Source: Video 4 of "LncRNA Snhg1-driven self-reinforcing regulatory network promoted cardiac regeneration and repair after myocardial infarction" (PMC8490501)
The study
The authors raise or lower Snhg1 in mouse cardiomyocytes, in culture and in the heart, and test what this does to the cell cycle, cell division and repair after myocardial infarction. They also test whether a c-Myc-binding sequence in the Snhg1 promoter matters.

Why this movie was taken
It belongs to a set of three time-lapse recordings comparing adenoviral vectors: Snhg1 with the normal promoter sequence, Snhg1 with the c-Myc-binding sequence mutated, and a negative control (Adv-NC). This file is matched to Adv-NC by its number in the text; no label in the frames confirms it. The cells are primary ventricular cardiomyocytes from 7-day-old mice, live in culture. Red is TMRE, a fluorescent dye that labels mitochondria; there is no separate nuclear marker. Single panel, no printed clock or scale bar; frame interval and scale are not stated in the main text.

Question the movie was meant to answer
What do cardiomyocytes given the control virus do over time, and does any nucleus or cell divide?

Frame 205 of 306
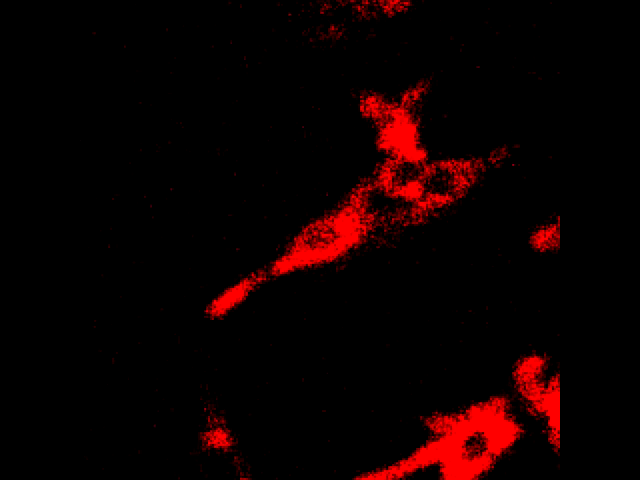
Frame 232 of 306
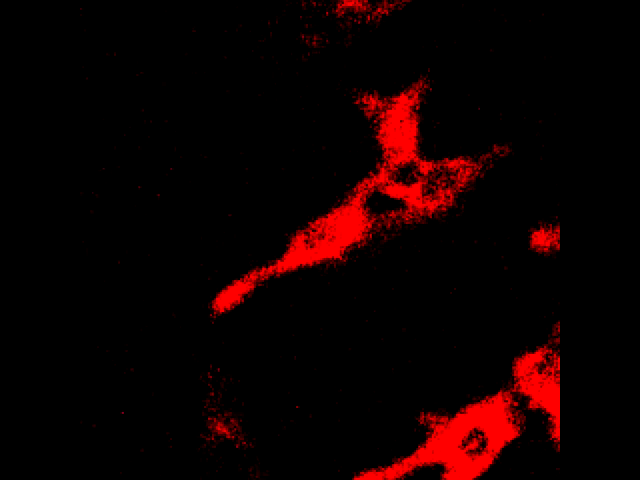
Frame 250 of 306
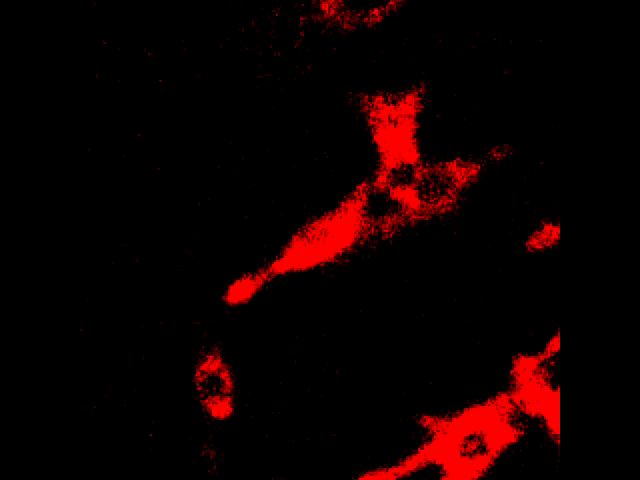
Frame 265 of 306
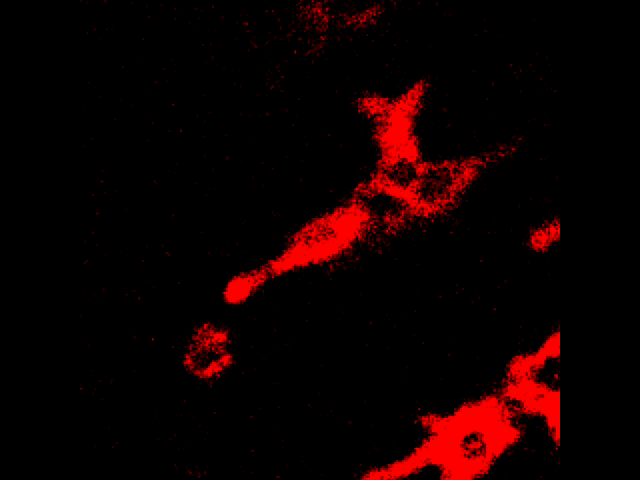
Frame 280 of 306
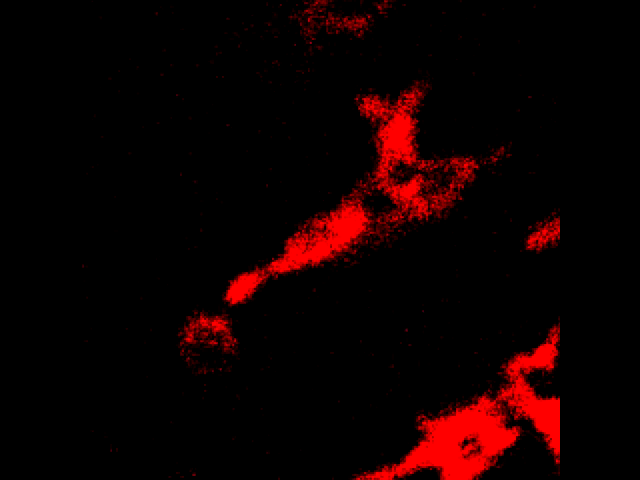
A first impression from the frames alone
Possible hidden tether: myocyte process and motile neighbour retract together. Seen: in frames 217-234 the stalled neighbour sends sparse TMRE specks toward the process tip, and in 232-234 the tip carries a few specks pointing back. Between the sampled frames 243 and 250 (247-250 in the earlier notes) the neighbour collapses from a faint wide ring into a bright oval, and the process shortens abruptly to a bulb after creeping back slowly for most of the movie. Inference: a thin contact or shared adhesion, invisible to TMRE, may have been under tension and then released, so a stationary myocyte and a crawling cell would be mechanically coupled. The specks make this slightly more than a coincidence of timing. However, frame 243 shows a smooth tip, the specks are near noise level, and it is one event. If the contact let go, both ends should recoil away from each other. The neighbour instead moves toward the process while its far side lets go, so release of a shared substrate adhesion or a common disturbance fits as well as a snapped tether.

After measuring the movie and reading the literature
Heart cell arm and passing neighbour jump together
Once in one recording, the long arm of a nearly still heart cell suddenly shortened in the same step in which a crawling neighbour let go at its rear and moved toward it; whether the two were attached was not tested.

The tests that would show a tether (membrane label, traction, cutting, faster imaging) cannot be run on this file, and the one comparable encounter in another movie shows no snap. What follows is one event in one pair of cells.

A nearly stationary cardiomyocyte extends a long process toward the lower left. A dim, crawling cell, perhaps a non-myocyte (inference; no marker), moves nearby. The file holds 102 distinct images, each shown three times.

The first reader's timing holds. The process creeps back slowly, then shortens 17.3 px in one step, between frames 247-249 and 250-252; no other of the 93 steps exceeds 3.9 px. In that step the neighbour loses its rear to a depth of 48 px, the deepest loss in the movie, and this and the next step are its two largest moves. Other cells show no common shift.

Two details change. The neighbour was already advancing in the two steps before. The specks of frames 217-240 are a real faint extension but stop short of the tip. The gap itself rises above background only in frames 241-246, and not in the last image before the jump.

An attachment could explain this: if the neighbour's front was held at the tip, release of its rear would drive both toward the myocyte, and the cells do join visibly from about frame 286. Against it, tip and neighbour step sizes are otherwise unrelated (r = 0.06), chance overlap is 2-4% but chosen after the fact, and only 1 of 2 tip encounters shows a snap. I give attachment about 40%, independent retraction about the same. Seen: simultaneous jumps. Untested: contact, tension and cause.

Time direction is also open. Stills in Fig 8H match the movie in reverse order by eye: 36 h resembles frame 70, 20 h frame 156, 1 h frame 251. Sudden losses outnumber gains at one threshold (19 to 6) but not the other (10 to 11), so movie order is favoured but not shown. The printed hours do not fit 102 images at 10 min.

The passages read in the paper report only that no division was seen in this group; Fig 8H pictures the short tip but does not mark it. The nearest opened work measures tension across neural crest contacts, and abrupt tail release is known. This would be a new case of a known kind, if it repeats.

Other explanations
1. Independent events, about 40%. The tip had crept back for much of the movie and could detach alone, and the neighbour is motile. Chance of falling in the neighbour's burst is about 4 of 93 steps (2 of 93 for its two largest), chosen after the fact. Against: closeness and the frames 241-246 signal. 2. Local disturbance or shared substrate patch, about 15%. For: only these two cells change clearly, and a weak fragment appears at the bottom edge in frames 250-257. Against: no agent visible. 3. Stage or focus jump, or splice, about 5%: other cells show no common shift. Separately, about 25% that the movie plays in reverse, in which case the event is a sudden extension with a neighbour spreading away.

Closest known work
Nearest opened: PMC5988567, neural crest cells build tension across a cell contact that drives separation. Same: force between touching crawling cells. Differs: force measured and cells part; here nothing is measured and the cells approach and later join. PMC10881163 (opened): fibroblasts show irregular, abrupt retractions of a narrow trailing edge; mesenchymal tail retraction often appears passive. Same: abrupt rear release. Differs: no partner cell. PMC5833423 (opened, searched words gave no passage; abstract): membrane nanotubes between cardiomyocytes and cardiac myofibroblasts. Differs: mitochondrial transfer, no tension in the abstract. PMC4398973 (not opened, abstract): inter-cellular forces in hemocyte repulsion. Left as new: at most one simultaneous shortening of a cardiomyocyte process with a neighbour's rear release.

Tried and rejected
First tip tracker lost the tip when the process broke into pieces or fused with the neighbour; replaced by an axis-restricted tracker, unusable after image 93 when the cells join. The a check neighbour mask merged other objects; its centroid was not used, and a check used a gated track. Checks returned no output and were rerun as 25 and 36. Common stage or focus jump rejected. Continuous bridge through frames 217-240 not found. Time-direction test mixed: main movie 19 losses to 6 gains deeper than 20 px at threshold 50, but 10 to 11 at threshold 25; Video 2, taken as forward, gives 25 to 20 and 30 to 27 at that depth but slightly more gains at 12 and 16 px at threshold 25; Video 3 gives more losses throughout by a small margin. Red signal in a box around the tip fell from 986 to 780 in the step, not interpreted because the process is saturated.

